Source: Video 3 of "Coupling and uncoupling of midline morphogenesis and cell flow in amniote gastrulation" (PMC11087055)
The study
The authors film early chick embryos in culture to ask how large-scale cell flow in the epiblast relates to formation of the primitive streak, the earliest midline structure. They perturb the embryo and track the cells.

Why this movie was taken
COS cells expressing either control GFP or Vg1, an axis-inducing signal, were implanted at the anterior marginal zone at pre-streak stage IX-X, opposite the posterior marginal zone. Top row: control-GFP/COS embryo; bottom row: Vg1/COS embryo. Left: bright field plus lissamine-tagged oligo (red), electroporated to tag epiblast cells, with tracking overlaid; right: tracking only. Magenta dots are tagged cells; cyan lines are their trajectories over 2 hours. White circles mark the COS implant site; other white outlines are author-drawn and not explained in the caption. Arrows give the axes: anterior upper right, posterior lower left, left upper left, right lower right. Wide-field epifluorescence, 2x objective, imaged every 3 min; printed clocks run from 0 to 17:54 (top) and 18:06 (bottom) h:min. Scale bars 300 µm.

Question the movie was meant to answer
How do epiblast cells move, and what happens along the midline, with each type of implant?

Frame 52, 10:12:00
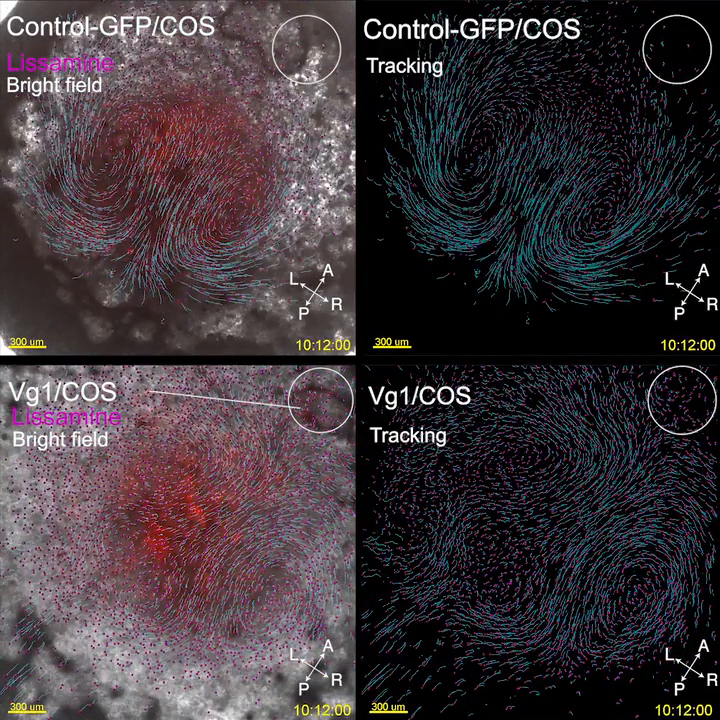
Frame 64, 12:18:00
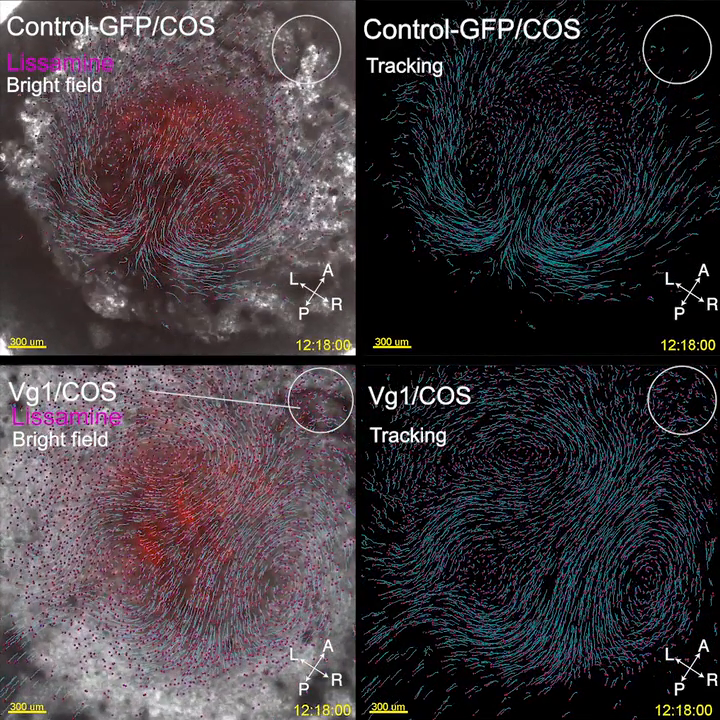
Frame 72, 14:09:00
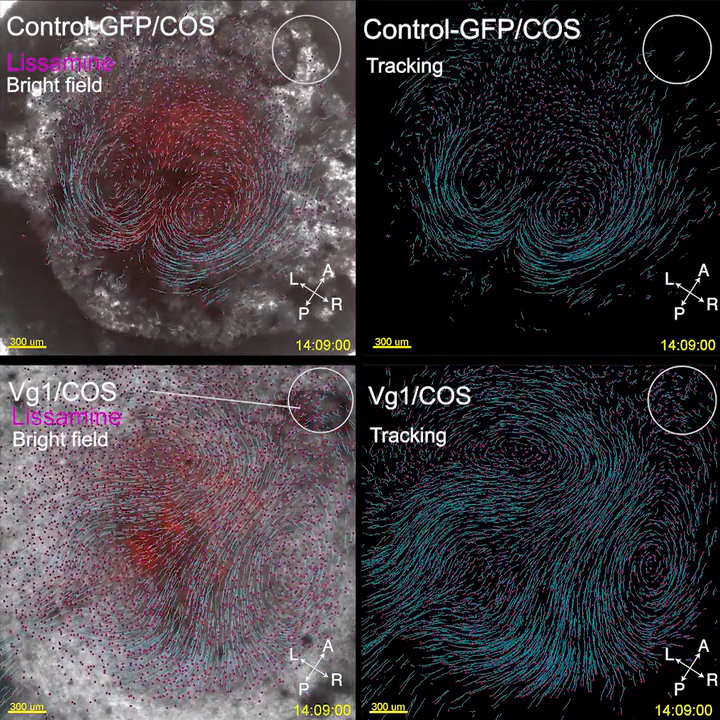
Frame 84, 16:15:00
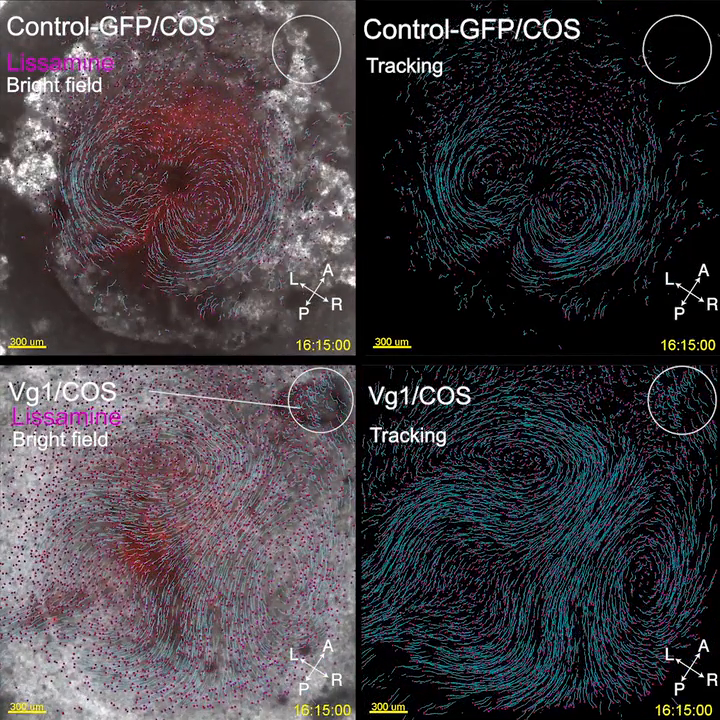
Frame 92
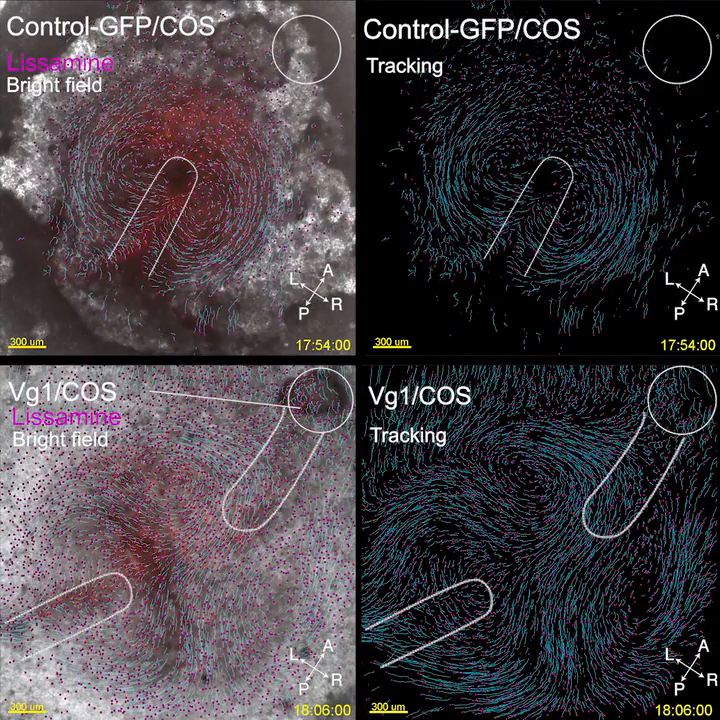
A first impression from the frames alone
Third dark, elongated band that neither author outline encloses. From about 14:57 the bright-field image shows a dark, narrow band extending posteriorly from the tagged central patch, and it is still present at 18:06. Tissue swept in from the left flank meets the induced stream there, and the tracks run along the band. The authors outline the implant-side and left-posterior structures, but not this one. By inference it may be a passive ridge or fold where two streams are squeezed together, a thickened continuation of the induced axis carried downstream, or an additional convergence site. It could also be shear of a patch that was already dark.

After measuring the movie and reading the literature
Dark strip between two facing streaks
In one chick embryo given a second body axis opposite its own, a dark strip appears crosswise between the two streaks; it does not behave like a third streak, and is best read as dark central tissue stretched by the flow.

In one embryo of one filmed with Vg1 alone, a dark band appears that neither author outline encloses. With drawn dots and lines masked out, its contrast rises from 0.10-0.17 before 14 h to 0.34 at 18:06, equal to the outlined authentic streak. It grows out of a broad disc that was already dark, which becomes elongated (aspect 1.5 to 2.3), and lies crosswise between the two streak tips.

Two things limit what can be said. No section or hypoblast marker exists, so the layer is unknown. And the test I hoped would show a deep layer moving apart from the surface failed: over 60 combinations of threshold, brightness reference and interval, the real dark shape was narrower than surface flow predicts in only 12. The dark area was smaller than predicted in 60 of 60, but in some settings by only 5-8%.

What is seen is that the dark pattern travels with the tracked cells: moving the earlier mask with the flow beats leaving it still in 56 of 60 settings. The sheet stretches along the band at about 0.07 per hour. The simplest reading is that the stream from the induced axis fans out and draws a dark central patch into a strip. The left flank does not feed it; cells there move away to the left.

It does not behave like a third streak. The sheet narrows across the band at 0.02-0.03 per hour, against 0.08-0.10 across the two streaks. It expands overall in 14 of 14 time steps, while the authentic streak contracts in 14 of 14. The induced streak expands in 7 of 14, however, so expansion by itself is not proof. A narrow fold below the resolution of the flow map is also possible.

The source paper's Brachyury stain of a Vg1 embryo shows a pale, unstained strip between two positive streaks. I matched it to the movie by eye; it may be another animal. The passages read do not discuss it, nor do the other figures for this experiment mark it.

Hypoblast is known to be pushed ahead of a streak into the germinal crescent (PMC7058932). Two facing streaks might trap it between them; this remains an untested idea at about one in four. The Vg1+aphidicolin embryo shows a dark crescent at its flow front rather than a strip, so a flow can gather dark tissue even with diminished streaks.

A section with Brachyury and a hypoblast marker, in several embryos, would decide.

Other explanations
(a) Lower layer (hypoblast) herded between two streaks: about 25%. For: endoblast and streak-derived endoderm are known to displace hypoblast (PMC7058932); the position fits; the Fig. 3D strip lacks Brachyury. Against: the dark pattern largely follows the tracked cells (56 of 60); lissamine is rich in the patch; no section. Deep and surface layers could also move together, so (a) and the best reading are not fully separable. (b) Fold or compression ridge: about 12%. For: weak transverse shortening. Against: net expansion. A fold narrower than the PIV window (about 11 px sigma) could be missed. (c) Third streak or ingression site: about 3%. Against: strain and no stain there in Fig. 3D, if comparable. (d) Shadow, yolk or focus: about 5%. Against: lasts over 3 h and moves with tissue.

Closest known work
Nearest: PMC7058932 (opened in passages): hypoblast displaced ahead of the streak into the germinal crescent. Same possible material; single axis, no strip between streaks. PMC10699781 (opened in passages): twin streaks with flow repellers, and a model case of opposing streaks (Fig. S13, not seen). Same geometry; as far as read it treats epiblast flow, not a dark band. PMC12137940 (opened in passages): repellers in normal chick flow. PMC11087055 (source, opened in passages): same embryo, band not named in passages read. PMC9270967, PMC9188750: abstract openings only. Left as new: a dark non-streak strip between opposing streaks, in one filmed embryo.

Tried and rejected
Overlay artefact: rejected by masking. Inflow from left flank: rejected. Third streak: not supported by strain. Independent narrowing of the dark layer: dropped after the robustness test (12 of 60). Measurements against the final (passive) reading: actual dark area below prediction in 60 of 60 settings; with unnormalised brightness from 12:03, advection did not beat static in 4 of 5 thresholds; mask overlap is moderate (0.49-0.51); long-interval texture r only 0.33. PIV check: forward-predicted dots within 1.5 px in 46-48% vs 29-34% static and 13-17% reversed: direction right, tracking imperfect. Checks (no output) and 18 (advection part failed) were redone. Fig. 3D was matched by eye only.

